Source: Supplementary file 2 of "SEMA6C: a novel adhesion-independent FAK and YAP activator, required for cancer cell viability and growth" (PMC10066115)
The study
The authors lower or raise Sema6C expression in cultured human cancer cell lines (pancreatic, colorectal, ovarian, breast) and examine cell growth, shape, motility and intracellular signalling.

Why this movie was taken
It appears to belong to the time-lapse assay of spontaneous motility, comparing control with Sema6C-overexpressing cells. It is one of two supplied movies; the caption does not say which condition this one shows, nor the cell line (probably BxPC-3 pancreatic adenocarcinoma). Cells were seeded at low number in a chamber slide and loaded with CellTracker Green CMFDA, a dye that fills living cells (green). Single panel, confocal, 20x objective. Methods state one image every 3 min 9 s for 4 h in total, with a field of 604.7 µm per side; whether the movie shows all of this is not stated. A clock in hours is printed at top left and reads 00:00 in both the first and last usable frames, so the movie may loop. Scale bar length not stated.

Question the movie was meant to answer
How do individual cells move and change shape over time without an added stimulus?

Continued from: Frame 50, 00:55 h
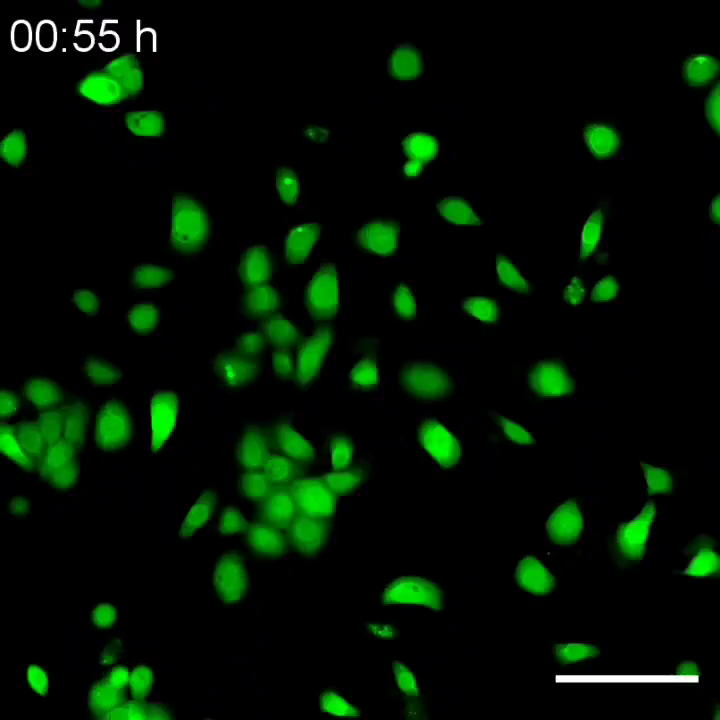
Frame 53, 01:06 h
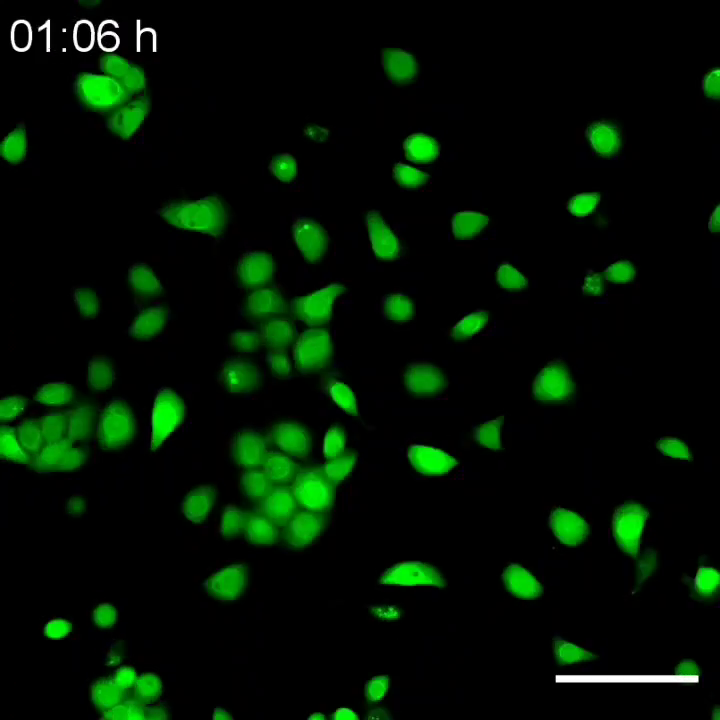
In this replayed interval the loose cluster above the central island gains a member and tightens, direct support for contacts accumulating. The large teardrop beside it comes to abut the cluster while drawing a point outward, and the spindle lying against its edge shortens into a rounded block yet stays joined. Probably the junctions outlast actomyosin contraction here.

Just outside the cluster, the compact cell with a faint apron has apparently become a spindle, with a faint end facing the cluster and a thin tail opposite. It has moved away from where the apron lay, so that apron did not set its course as I had suggested; a new front or stretched rear adhesion could explain its present shape.

At lower right, the parted pair separates further. The partner beside the dim, poorly loaded cell swaps its point to the opposite end, and that point now reaches the dim cell. The dim cell has itself gone from a rounded patch to a tapered body with a thin tail, so it is apparently remodelling like a living cell rather than lying inert.

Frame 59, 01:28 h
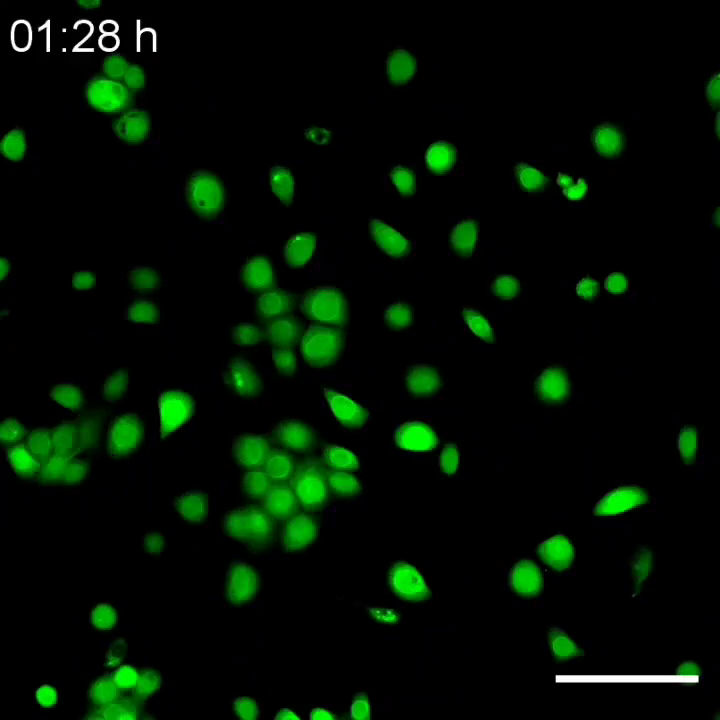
Within the general retraction of this replayed interval, some cells complete an extension-and-contraction cycle that carries them forward. The oval at lower right draws out into an upright spindle by 01:17, then by 01:28 gathers into a compact body near the spindle's lower end. Probably a protrusion anchored first and actomyosin then pulled in the rear. Its rounded neighbour barely moves, so the shift is the cell's own.

Polarity can also reverse. The spindle between the cluster and the central island broadens at its former tail end and tapers at the opposite end, so that tail was no lasting rear. Either the front switched ends or the cell re-spread after contraction.

The fan-shaped cell becomes an oval close to its bright neighbour, then narrows and bends its path past it. Its lamella therefore explains the first step better than the second, where avoidance of the neighbour is possible but unproven.

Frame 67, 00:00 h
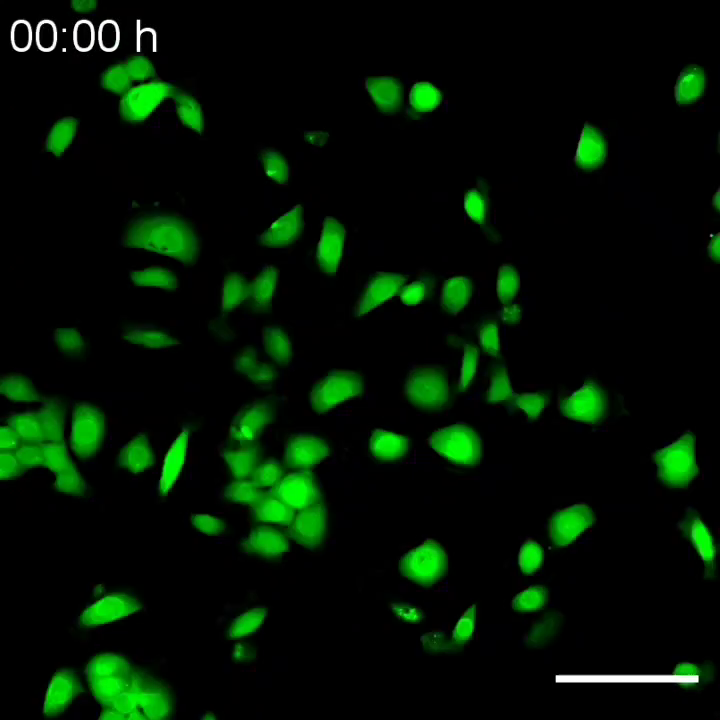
The clock's return to 00:00 is another replay, so the spread shapes and changed positions are the opening state, not recovery. In the last real steps, to 01:50, contraction carries a cell forward. The pointed cell above the central island keeps its tip at 01:39, then by 01:50 has become compact and shifted away from where the tip lay, toward its bright neighbour. The tip was therefore probably a rear held by adhesions and then pulled in by actomyosin, so the compaction included a probable forward step.

Other cells mainly reorient: the bright neighbour turns from crosswise toward upright while the small oval beside it swings the opposite way, arguing against a shared guiding cue. On the island's right flank, the two small cells become rounder and change position while the core stays joined.

The dim speckled cell at lower right shifts by about one cell length and turns between 01:28 and 01:39 with no neighbour touching it, its tapered tail intact. It is therefore probably a living, poorly loaded cell that moves by itself rather than a tethered fragment.

At upper right, the lobed body remains small and compact without re-spreading, which fits apoptosis but does not prove it.

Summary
Sparsely seeded carcinoma cells balance substrate traction, which probably pairs actin protrusion with actomyosin contraction, against adhesion to neighbours. CellTracker reports their dye-filled volume; these proteins are not labelled. From 00:00 to 00:44, single cells switch among crescents, spindles, triangles and ovals, and many relocate, while contacts form and break. The central island opens gaps at 00:22, when a focus or illumination change also dims the cells, closes most of them by 00:33 and still holds together at 00:44, although its margin reshapes. Two slender cells lie together at 00:44 and separate by 00:55, while another parted cell gains a new partner. Around 01:06, one cell advances as a fan in the direction its lamella had faced, and the cluster above the central island gains a member. By 01:50 the free cells cover about a third less area, their length-to-width ratio has fallen from about 1.6 to 1.3, and their median step is about half that at the start. Rounding and slowing therefore go together, yet some contractions still carry the body forward. The later returns to 00:00 replay the same cells; they show neither recovery nor a second round of migration.

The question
Partly answered. Without an added stimulus, single cells repeatedly extend, contract, turn and change neighbours, with no evident common direction. Polarity can appear between recorded steps but often fails to persist. Shape does not predict travel: the large upper-left crescent reshapes with little displacement between 00:00 and 00:44, while smaller cells shift clearly. Most neighbours in the central island stay together. The 00:00, 00:22, 00:33 and 00:44 frames show shape cycling; 00:55 to 01:28 shows separation, partner exchange and lamella-led movement. Only 11 distinct time points are shown, at 11-minute clock steps that are not a whole multiple of the stated 3 min 9 s, so speeds are approximate and some matches uncertain. In the companion movie, single cells take steps about a third as long and most cells sit in larger islands, but neither movie's condition is stated and crowding differs, so no conclusion about Sema6C follows.

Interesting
Clusters hold while many free-cell contacts break within one or two 11-minute steps. In MDCK epithelial cells, contacts after collision last roughly 200 to 600 minutes, less on stickier substrata, and an E-cadherin-blocking antibody shortens them [PMC3422298]. Junction maturity may decide which contacts survive traction here. Confidence is moderate; E-cadherin imaging with cadherin blockade, plus denser time sampling, would test this.

Some dim or speckled bodies shift with neighbouring cells, but one at lower right draws out a tail and later moves about a cell length with no neighbour touching it. At least that one is probably a living, poorly loaded cell; others could be tethered fragments or dying cells. Confidence is moderate for the moving one and low for the rest. Membrane labelling with annexin V and a viability dye could distinguish these, and high-resolution imaging could reveal tethers.

The population rounds and slows by 01:50, and the companion movie shows shrinkage and slowing over the same clock times. A shared cause, such as light stress, cooling or medium conditions, is therefore likelier than Sema6C level; contractility may rise or spreading weaken. Confidence is moderate for the trend but low for its cause, since focus could hide thin lamellae and the companion has few single cells. Outline measurements from z-stacks, reduced-light and temperature controls, and ROCK or myosin inhibition would separate these, ideally in matched control and Sema6C-overexpressing cells.

